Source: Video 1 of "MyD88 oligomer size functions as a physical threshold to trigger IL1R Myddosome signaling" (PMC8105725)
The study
The authors place living EL4 cells (a mouse lymphoma T cell line that responds strongly to IL1) on a flat supported lipid bilayer carrying freely diffusing mouse IL1β. They use TIRF microscopy, which lights only the thin zone where the cell touches the bilayer, to follow IL1 receptor signalling proteins. MyD88 is the cytoplasmic adaptor that links the IL1 receptor to downstream kinases.

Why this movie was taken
It images ligand and adaptor together in one EL4 cell as it interacts with the bilayer. MyD88 is tagged with GFP at its own gene by CRISPR/Cas9, so it is not overexpressed. IL1β is tethered to the bilayer through a Halo tag labelled with the dye JF646; the IL1 receptor itself is not labelled. Three panels: left, IL1β (grey); middle, MyD88-GFP (grey); right, merge with IL1β magenta and MyD88 green. The printed clock runs from 0 to 1000 s; the exact frame interval is not stated for this movie. Experiments were done at 37°C. Scale bar 5 µm.

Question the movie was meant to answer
How do the distributions of IL1β and MyD88 at the contact surface change over time, and how do they relate to each other in place and timing?

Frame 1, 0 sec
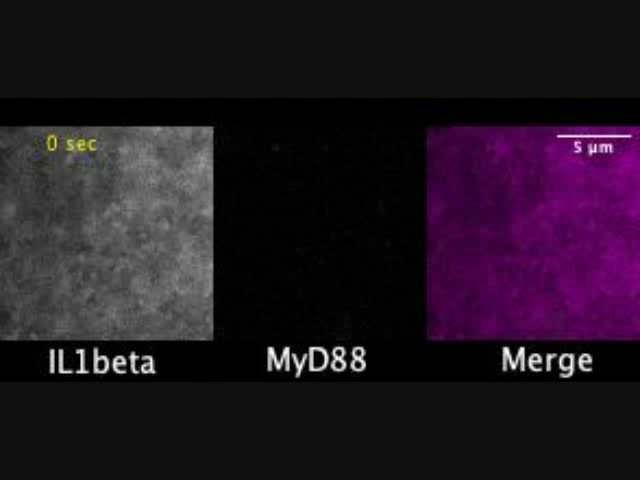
The bilayer stands in for a cytokine-presenting surface: tethered IL1β diffuses in its plane, and an EL4 T cell that settles on it can bind the ligand through its own IL1 receptors. From other work, IL1β bound to IL1R1 recruits the co-receptor IL1RAcP, bringing their cytoplasmic TIR domains together. MyD88 docks there through its TIR domain, and its death domain assembles with IRAK4 and then IRAK1 or IRAK2 into the Myddosome, which leads to NF-κB activation. Since receptors are unlabelled, their engagement must be inferred from mobile IL1β being trapped and concentrated. MyD88-GFP, at its native level, should appear as spots only when it gathers close to the contact membrane. The experiment therefore asks whether ligand and adaptor gather at the same places, and in which order.

At 0 s the system looks unengaged. IL1β is spread over the whole bilayer, only mildly uneven, with no distinct clusters and no cell-shaped footprint. MyD88 is almost absent apart from one or two barely detectable specks, which are too weak to call assemblies. Most likely the cell has not yet landed or is only just touching; its cytosolic MyD88 would then lie beyond the thin illuminated zone.

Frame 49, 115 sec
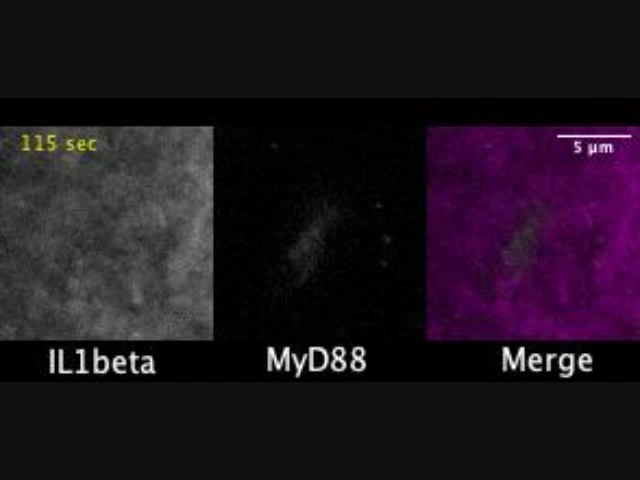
The EL4 cell appears to probe the bilayer and then settle on it. Brief MyD88 patches show at 20 s and 30–35 s a few micrometres from the later contact and vanish within seconds, probably short touches by this cell, though a neighbour cannot be excluded. From about 65 s a faint, diffuse MyD88 haze stays, then strengthens and lengthens by 115 s into an oblique patch roughly 5 µm long and 2 µm wide. Its smooth texture suggests unassembled cytosolic MyD88 entering the thin illuminated zone as the cell's underside comes close, rather than adaptor recruited to receptors. The narrow shape probably reflects partial contact, with the rest of the cell still too far away to be lit.

IL1β beneath the patch shows no matching enrichment; its changing mottling resembles that elsewhere on the bilayer. A few receptors may already have bound ligand, but sparse binding would be lost against so much free IL1β. The small MyD88 specks lie outside the haze, and some hold their positions from before it appeared, so they are probably background particles, although tiny early membrane contacts are possible. Close apposition therefore precedes any visible ligand clustering or convincing MyD88 assembly.

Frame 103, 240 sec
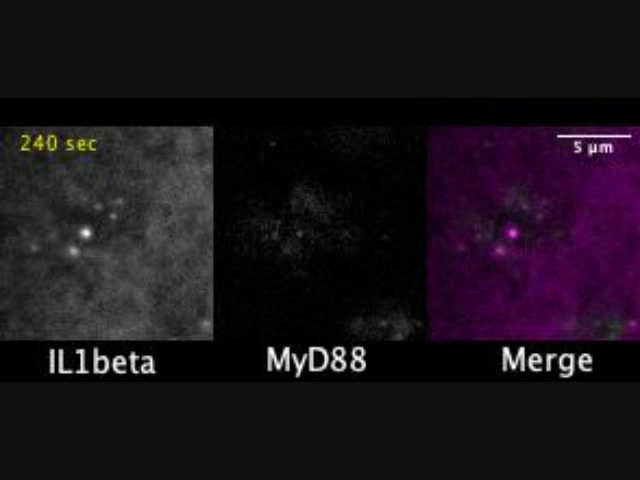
The EL4 cell has begun capturing bilayer IL1β and concentrating it under its contact. Faint ligand spots are clear from about 135 s, one is bright by 200 s, and by 240 s two prominent clusters sit among several dimmer ones. Their persistence and growth fit mobile ligand being trapped by unlabelled IL1 receptors, although binding and coalescence cannot be separated. They brighten while the free ligand signal far from the cell drops by more than a third from its starting level, probably mostly by bleaching.

Meanwhile the MyD88 haze broadens from a strip to an irregular patch, so more of the underside probably lies close to the bilayer. The first visible order is not simply ligand then adaptor: at the upper early site a MyD88 speck stands out from 120 s, about 15 s before ligand rises clearly there. Sparse ligand could be hidden by the bright bilayer. The speck lasts until about 185 s and fades while its ligand stays; another marks the lower ligand spot at 175–190 s. At 240 s only a faint speck sits on the brightest cluster. These are probably small, short-lived MyD88 assemblies, which EL4 cells also make in related work (PMC10561168), or points of closer contact.

A second MyD88 haze is clear from about 140 s at the field's edge, probably another cell landing.

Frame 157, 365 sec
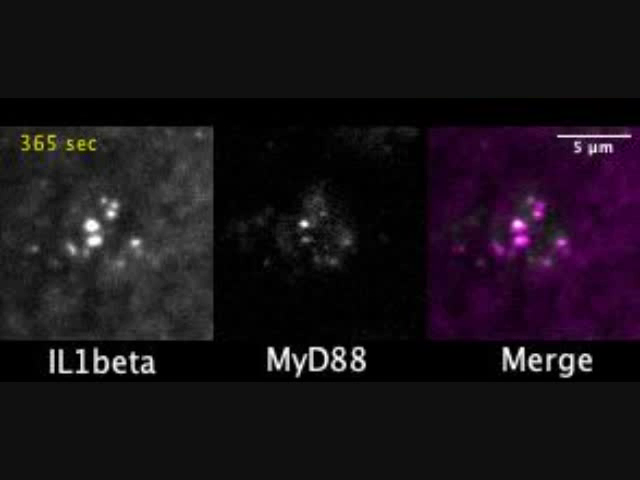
The EL4 cell now moves from capturing ligand to recruiting MyD88 at its largest ligand cluster. The dominant IL1β cluster elongates at 265–275 s as a small neighbour meets it, and is round and larger by 285 s, so the two probably fused. A second cluster grows beside it from about 285 s, while smaller ones strengthen nearby and at the contact's edge. Both coalescence and new capture probably contribute.

MyD88 lags behind. Only faint, flickering signal lies on the dominant cluster up to 285 s; then a distinct spot appears within one or two samples, at 290 s, persists, and strengthens further by 335 s. It stands out from the cytosolic haze, so recruitment to engaged receptors, probably as an early Myddosome, is more likely than closer contact alone. Its abrupt start just after the ligand clusters join fits a need for enough receptors close together, though one event cannot prove it. The adjacent cluster gains its own MyD88 spot from about 345 s and some peripheral ones carry weaker signal, yet other ligand clusters show little. Ligand accumulation therefore seems insufficient for immediate MyD88 assembly.

The second cell's haze at the field's edge is gone by 360 s, so that cell probably left or lifted.

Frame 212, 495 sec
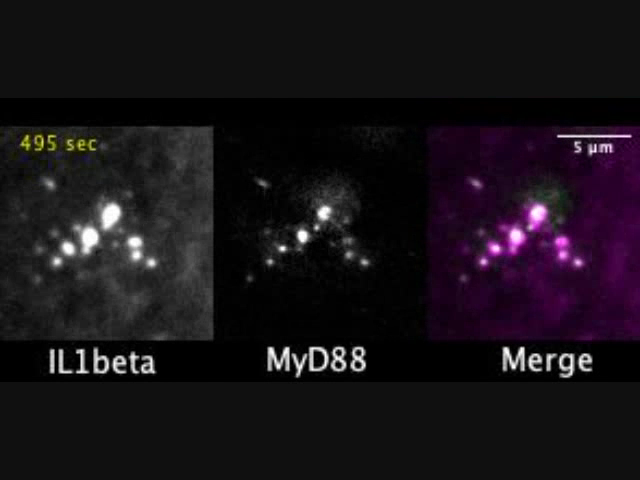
The EL4 cell is now recruiting MyD88 at many of its ligand clusters, while the IL1β clusters keep merging and splitting. The two central clusters join at about 385–395 s, but two MyD88 spots stay distinct within the merged patch. By 425 s the patch has divided: its upper part, still carrying one MyD88 spot, joins the upper cluster, and the lower part keeps the other. Receptor-rich zones can thus exchange material together with their assemblies; related work on EL4 cells also reports Myddosomes merging and then splitting (PMC10561168).

The upper cluster had held ligand for over a minute with little lasting MyD88. After receiving this material it gains new MyD88 from about 435 s, bright by 450 s, again soon after a fusion. By 495 s both major clusters and many along the two arms carry MyD88. Recruitment can also lapse: the largest cluster on one arm carries a MyD88 spot at about 370–390 s but is nearly bare by 480 s, just as a smaller outer cluster becomes bright. Ligand amount alone therefore does not set recruitment.

The cytosolic haze withdraws from between the arms and gathers beyond their apex, probably as the cell shifts or partly lifts. MyD88 spots persist outside it, favouring receptor-anchored Myddosome-like assemblies over local closeness.

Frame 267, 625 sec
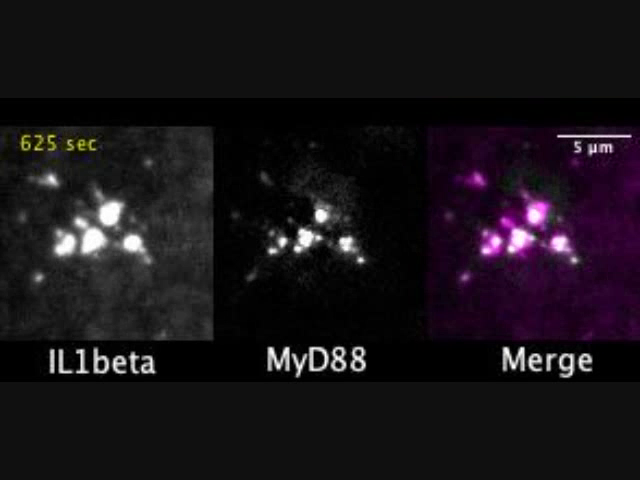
The EL4 cell is consolidating its captured IL1β into fewer, larger patches while MyD88 recruitment catches up. On the arm whose largest cluster had lost its MyD88, the signal returns from about 500 s and is strongest at 530 s, just as the two inner ligand clusters fuse; after a brief dip it stays bright from 560 s. Recruitment at one site can therefore lapse and resume, with fusion perhaps adding receptors or bringing existing assemblies together.

The other arm's clusters draw inward and partly merge, possibly through receptor diffusion or cytoskeletal pulling. MyD88 still forms several distinct spots within these broad patches, suggesting multiple Myddosome-like assemblies in one receptor-rich zone, although saturated ligand signal may hide finer structure.

The pairing remains loose: an outer IL1β cluster weakens while its MyD88 stays bright, so an assembly may outlast much of its local ligand. Conversely, an isolated ligand spot grows while its MyD88 fades. The cytosolic haze also weakens, probably from reduced close contact or bleaching; substantial depletion into assemblies is less certain.

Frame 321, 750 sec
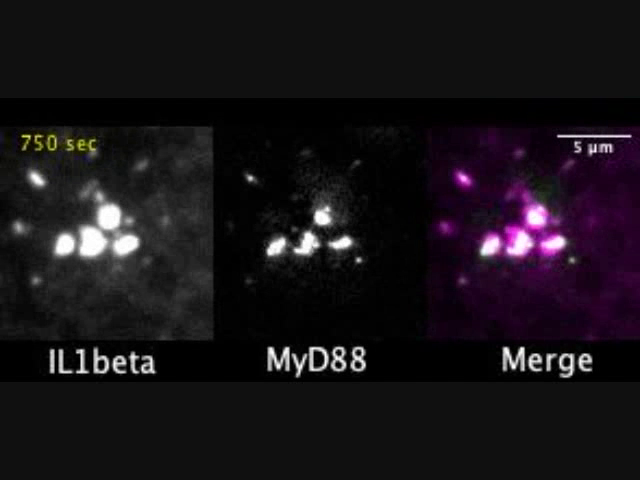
The EL4 cell is gathering its receptor-bound IL1β into four compact patches, and the associated MyD88 is consolidating too. A satellite beside the central IL1β patch is absorbed by about 705 s, and one flank cluster becomes compact, yet two MyD88 spots stay separate beneath it until about 725 s. On the opposite arm, the outer ligand cluster regrows from 645 s, then joins its inner neighbour between 705 and 730 s. By 750 s several separate MyD88 spots have become bright, elongated patches on the ligand. Myddosome-like assemblies are probably being crowded together as receptors merge, with new recruitment also possible; resolution cannot show whether they fuse.

A small MyD88 spot stays in place at the outer end of that arm, little dimmed, while the ligand there falls to about a quarter as the cluster moves inward. An assembly can apparently part from most of its local IL1β.

An isolated ligand cluster compacts by 645 s as its MyD88 brightens and persists, whereas another strengthens with almost none. Recruitment therefore remains uneven between sites.

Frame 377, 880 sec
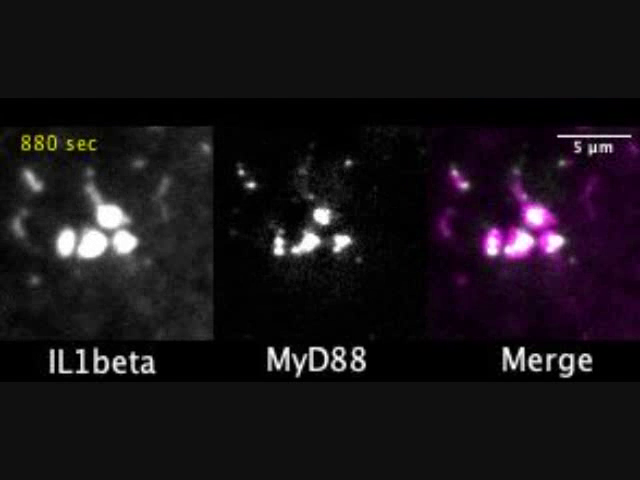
The EL4 cell keeps its four large IL1β patches and now gathers ligand mostly in thin, elongated structures around them. A chain of spots leading outward from the apical patch becomes a nearly continuous tail by 860–880 s, its tip already drawing in by at least half a micrometre after 820 s. The isolated cluster lengthens, its neighbour becomes an arc after gaining weak MyD88 at 800–860 s, and faint streaks appear on the opposite side from about 835 s. Receptors are probably aligned along narrow membrane contacts such as ridges or filopodia.

MyD88 stays strong on the large patches but sparse along most new streaks. On one flank patch the elongated MyD88 opens again into two spots from about 755 s under a single ligand patch, and the isolated cluster also shows two from about 760 s. Crowded Myddosome-like assemblies therefore seem to stay at least partly separate, rather than fusing with their ligand.

Elsewhere the pairing breaks. A distant ligand spot loses its MyD88 by about 780 s while its ligand holds steady, and the stranded MyD88 spot dims to under half. Those assemblies probably came apart, bleached or left the illuminated zone. Cytosolic haze strengthens slightly beyond the flank patches, suggesting the cell's close contact is shifting.

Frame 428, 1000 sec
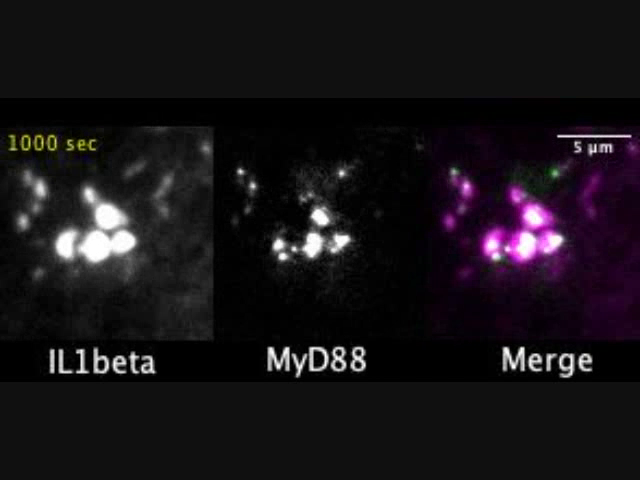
The EL4 cell holds its receptor-bound ligand in four large patches, the central and one flank patch now edging together, while the thin structures around them break up and compact. The apical tail shortens by about 1 µm between 880 and 960 s into one bright IL1β spot close to its patch, which favours inward gathering. The arc breaks into spots by about 900 s, one of which brightens, and the isolated cluster resolves into several. Retracting membrane contacts could do this, as could receptor coalescence within them.

MyD88 stays strong on the large patches but weak on the compacted tail and arc-derived spots, so compaction alone does not bring prompt recruitment. A small MyD88 spot that has long sat on the side of the central patch now stands apart as the main MyD88 mass draws away, and from about 960 s it lies at the edge of the ligand. The flank patch's lower MyD88 spot likewise sits at its ligand's edge, and the stranded spot is gone by about 980 s. Myddosome-like assemblies therefore appear discrete and only loosely matched to ligand amount.

Overall, strong ligand clusters usually came first and lasting MyD88 followed, with site-dependent delays; downstream signalling was not visualised.

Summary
The EL4 cell turns mobile, bilayer-bound IL1β into dense clusters, presumably by trapping it with its unlabelled IL1 receptors, and then gathers MyD88 at many of them. At 0 s ligand is spread over the bilayer. Brief MyD88 touches at 20–35 s and a lasting diffuse haze from about 65 s mark the cell's approach; IL1β spots are clear from about 135 s. At 240 s the brightest ligand cluster carries only a faint MyD88 speck. A persistent MyD88 spot appears there abruptly at 290 s, just after a neighbouring ligand cluster joins it. By 495 s many clusters along two arms carry MyD88, probably as Myddosome-like assemblies, although IRAK kinases were not imaged. Ligand clusters merge, split, exchange material and move inward, leaving four large patches by 750 s that persist to 1000 s. MyD88 often stays as separate spots within or beside these patches, while thin ligand structures around them form and then compact with little MyD88.

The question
The movie answers this partly. Both proteins go from diffuse or undetectable to clustered, and they largely share sites. Large ligand clusters usually precede lasting MyD88: compare 240 s, with bright IL1β but barely any MyD88, with 290–335 s. The upper central cluster holds ligand for over a minute before gaining strong MyD88 at 435–450 s, but by then it has also received ligand and a MyD88 spot from its neighbour. The earliest specks do not show a clear order: one MyD88 speck stands out at 120 s, before ligand is clear there at 135 s, though the bright bilayer could hide sparse ligand. Recruitment can lapse and resume, as on one arm at 480–530 s, and overlap is incomplete. At 750 s a MyD88 spot has little ligand, from 780 s a distant ligand spot has no MyD88, and at 1000 s peripheral ligand is unevenly marked. One cell, unlabelled receptors, bleaching and saturated ligand signal prevent a measured ligand threshold, and coincidence alone does not prove that clustering causes recruitment.

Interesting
1. MyD88 forms separate spots under shared ligand patches (395–420 s, 685–725 s, 755–1000 s), and merged patches can split again with a spot in each part (425 s). Receptor zones may merge while Myddosomes stay discrete. Related work on EL4 cells describes clusters of several Myddosomes that favour TRAF6 and LUBAC recruitment (PMC10561168). I am fairly sure of the spots, less sure of their identity. Super-resolution imaging of MyD88 with tagged IRAK4 would test this.

2. Ligand and MyD88 can part in both directions. One MyD88 spot stays in place as its ligand moves inward (705–750 s), dims to under half by 880 s and is gone by about 980 s; a distant ligand spot keeps its ligand but loses its MyD88 by 780 s. An assembly may briefly outlast most of its local ligand, and bound ligand may outlast its assembly, although dim ligand, bleaching or a vesicle near the membrane could look the same. Confidence is low to moderate. Labelling IL1R1 and an endosome marker, and tracking many such spots, would help.

3. Peripheral ligand forms streaks and a tail whose tip draws toward its patch (820–960 s, about 1 µm after 880 s), with sparse MyD88. Receptors may be carried inward along retracting membrane contacts before, or without, recruiting MyD88. I am moderately sure of the inward gathering but unsure of its cause. Imaging actin and membrane, with acute inhibition of actin or myosin, would test the mechanism.

